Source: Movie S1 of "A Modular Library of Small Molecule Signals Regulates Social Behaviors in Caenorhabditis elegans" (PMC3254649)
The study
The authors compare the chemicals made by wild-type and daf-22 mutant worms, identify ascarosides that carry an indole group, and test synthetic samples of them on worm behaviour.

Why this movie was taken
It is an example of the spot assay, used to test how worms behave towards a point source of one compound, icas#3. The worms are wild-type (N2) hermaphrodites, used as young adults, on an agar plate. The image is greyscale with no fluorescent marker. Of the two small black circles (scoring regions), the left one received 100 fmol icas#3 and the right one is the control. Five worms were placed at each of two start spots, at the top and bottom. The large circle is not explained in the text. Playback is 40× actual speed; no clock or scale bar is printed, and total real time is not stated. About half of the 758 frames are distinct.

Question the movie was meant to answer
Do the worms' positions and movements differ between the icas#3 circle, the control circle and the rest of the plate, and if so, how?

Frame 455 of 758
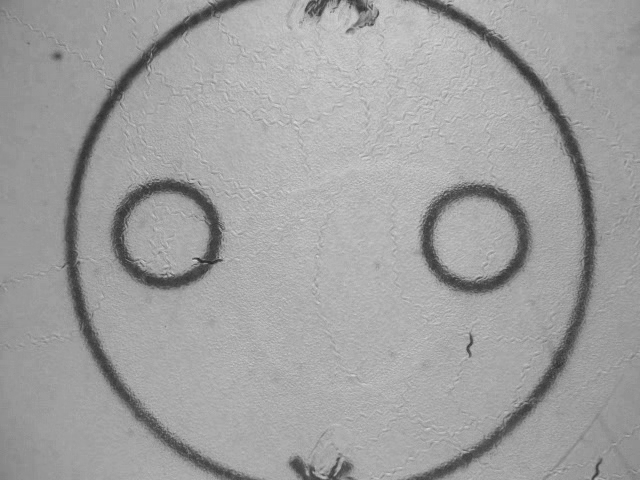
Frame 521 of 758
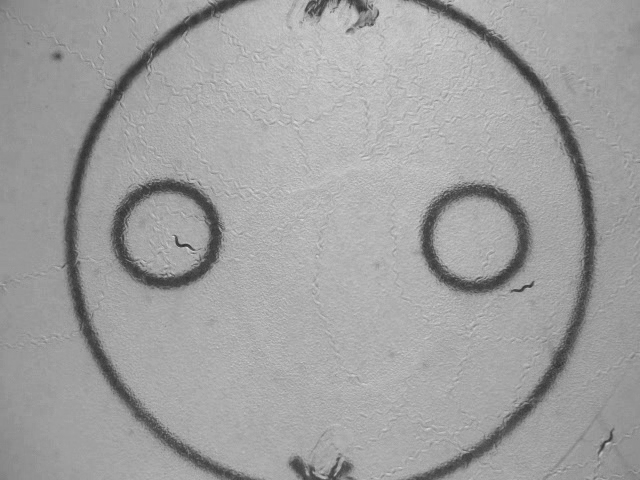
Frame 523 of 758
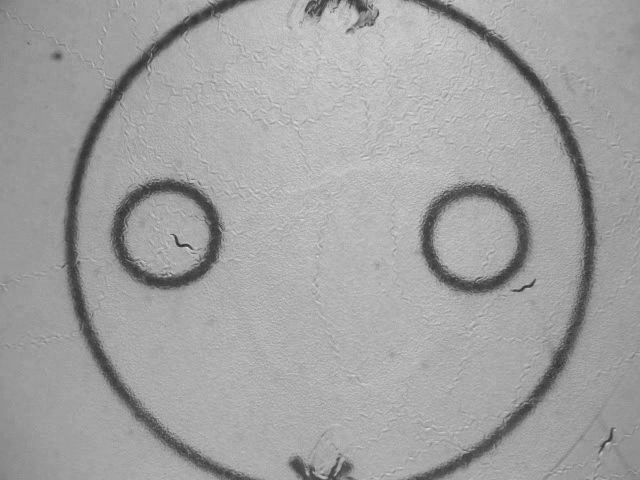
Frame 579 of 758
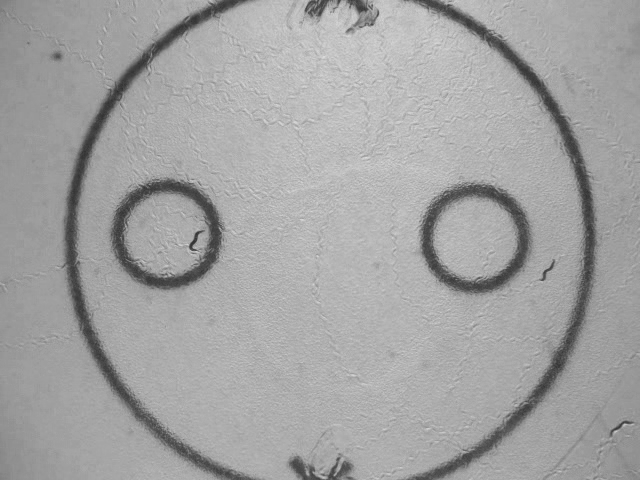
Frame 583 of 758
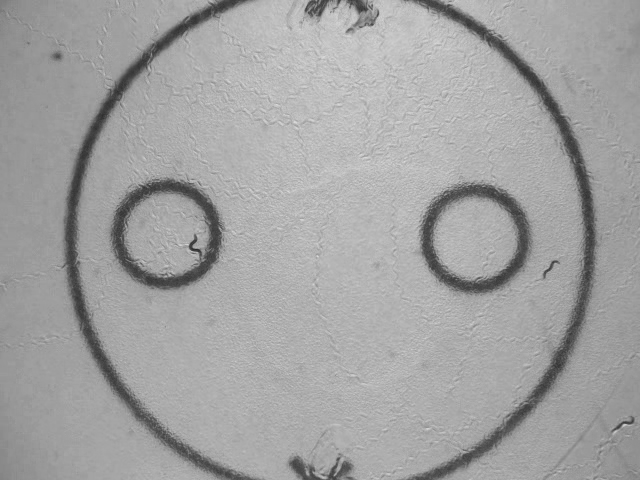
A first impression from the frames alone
A slow phase shared by all visible worms overlaps the second icas#3 residence. Seen: from about 433 to 645 every clearly visible worm makes little ground, including the one beside the control circle and the far outsider, whereas several worms crossed many body lengths in similar intervals before 430. The outsider stays within a few body lengths for about as long as worm 3 stays at icas#3. Established: worms off food show spontaneous low-activity states and change their search with time. Inference: part of the second 'retention' could be a time-dependent or plate-wide drop in activity, spread of icas#3, or uneven frame sampling. A newcomer runs fast at about 655-692 while the others stay slow, which argues against a sampling effect at least in that stretch. What still separates worm 3 is repeated redirection with almost no net travel. This is the strongest confound for the movie's main reading.

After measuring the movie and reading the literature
Worms far from the signal slow down too
Late in the movie, two worms outside the scent spot also slow down, and one of them, far away, crawls back and forth just like the worm staying on the spot, which fits the known habit of worms on food of switching between travelling and staying put, although the cause was not tested.

The first reader asked whether worm 3's second stay at icas#3 might partly reflect a slowdown affecting every worm. The deciding control, a solvent-only spot plate, does not exist among the movies, so the cause stays untested. What can be checked is whether the slowness is real and shared.

It is real. From about frame 440 to 645, 3 of 3 worms in view cover little ground, at most about 1.3 px per frame in 40-frame averages against 2-5 for most earlier travellers. Their bodies keep bending and shuttling. After 645 a newcomer steps like the early worms while the outsider is slow in the same frames, which argues against uneven sampling, though not directly within 433-645.

It is not one phase shared by all. The outsider was lingering at the lower edge by 331-349 while the others ran. The control-side worm slowed in four separate bouts. Two of two newcomers were fast. Against this reading, worm 3 and the control-side worm stopped and restarted together at 440-490 and stayed weakly correlated, so a brief common disturbance remains possible.

The reader thought redirection without travel set worm 3 apart. In 540-646 it does not: one resident and one outsider about 490 px from the source have similar path speed, net-to-path ratio and back-step fraction. Earlier, in 433-540, worm 3 moved faster and turned back more.

The source's Figure 2A draws the assay on an OP50 lawn, contrary to the 'off food' premise. Worms on OP50 alternate roaming with dwelling, in which they shuttle with little displacement. Individual dwelling is therefore my preferred reading, an inference at about 60%. It has a weakness: only 6% of early outside worm-frames were slow against 78% later, whereas dwelling usually dominates on OP50, so settling after transfer may contribute. I also expected fast worms to leave the field and slow ones to remain; the test gave no support (rho -0.23, p 0.44, 14 tracks).

S2 and S3 have too few worms, and S5's dwellers lie near its treated spot, so nothing repeats or refutes the finding.

The paper reports zone times and averaged effects of uniform icas#3, not this off-spot slowing. The lesson is limited: style of movement at the spot is not specific evidence of a response. Location is suggestive, with three animals visiting icas#3, two staying long, and none entering the control circle, which also means stay lengths cannot be compared here. The behaviour type is already known, and icas#9 is known to shorten roaming.

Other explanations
Time-dependent settling after transfer (about 40% as a contributor; compatible with individual dwelling). For: slow share 6% before 430, 78% in 430-645. Against: 2 of 2 newcomers fast after 645; the rise rests on two animals; one earlier worm (track 10) already had a slow bout at 169-188.
Common disturbance such as vibration or light (about 12%). For: worm 3 and track 14 stall and restart together at 440-490 and are weakly correlated later. Against: outsider slow earlier and not consistently correlated; zero image shift. Not excluded.
Uneven frame sampling (about 3%). Against: fast newcomer and slow outsider in the same frames; different onsets. Not directly excluded in 433-645.
Spread of icas#3 (about 4%). For: uniform icas#3 slows worms at some doses and lengthens stops (Figures S4D and 4D). Against: the slowest non-resident is the farthest (about 490 px), while newcomer 22 is fast at about 220-350 px. No concentration was measured.
icas#3 retention alone explains worm 3's second stay (not excluded, about 45% as the main cause of that stay; compatible with the others). For: 2 long-staying animals, worm 6 at 115-349 and worm 3 in the late stay to 757, and the paper's Figure 2D. Against: 1 of 1 continuous outsider matches it in 540-646 without applied compound nearby.

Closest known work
Nearest: PMC2762077 (opened, passages): roaming/dwelling on OP50; dwelling is slow, alternates forward and backward, little displacement; worms get 10 minutes after transfer before recording. Same: movement pattern of the slow worms here. Differs: no point source. Left as new: only that an untreated-area worm in this icas#3 assay moves like a resident, n=1 vs 1.
PMC5125752 (opened, passages): a lawn worm alternates roaming and dwelling; ascarosides including icas#9 shorten roaming. Differs: icas#9, uniform exposure, overnight explored area.
PMC10752585 (abstract only): leaving food arises from roaming and is suppressed in dwelling. Differs: lawn edge, not camera field.
PMC3610905 (abstract only): roaming, dwelling, quiescence as extremes of a continuum.
PMC3254649 (source, opened): uniform icas#3 increases stops, and lowers speed or raises reversals at some doses.

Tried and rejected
Frozen or duplicated run: rejected. Image drift: zero shift. Fast worms leaving the field as a general bias: tested, rho=-0.23, p=0.44, n=14 tracks; dropped as an explanation. Common motion signal: weak and inconsistent, with some nominally significant values among many tests; neither accepted nor excluded for worm 3 and track 14. Fixed false detections at (369,16), (580,165), (140,264), (167,273), (203,223) were left out of pooled counts. The tracker finds fast worms, so low speed is not a detection failure. Track numbers are segments, so one animal leaving and returning may count twice. Animations S1/S2 not opened: 10-minute spacing cannot resolve speed.

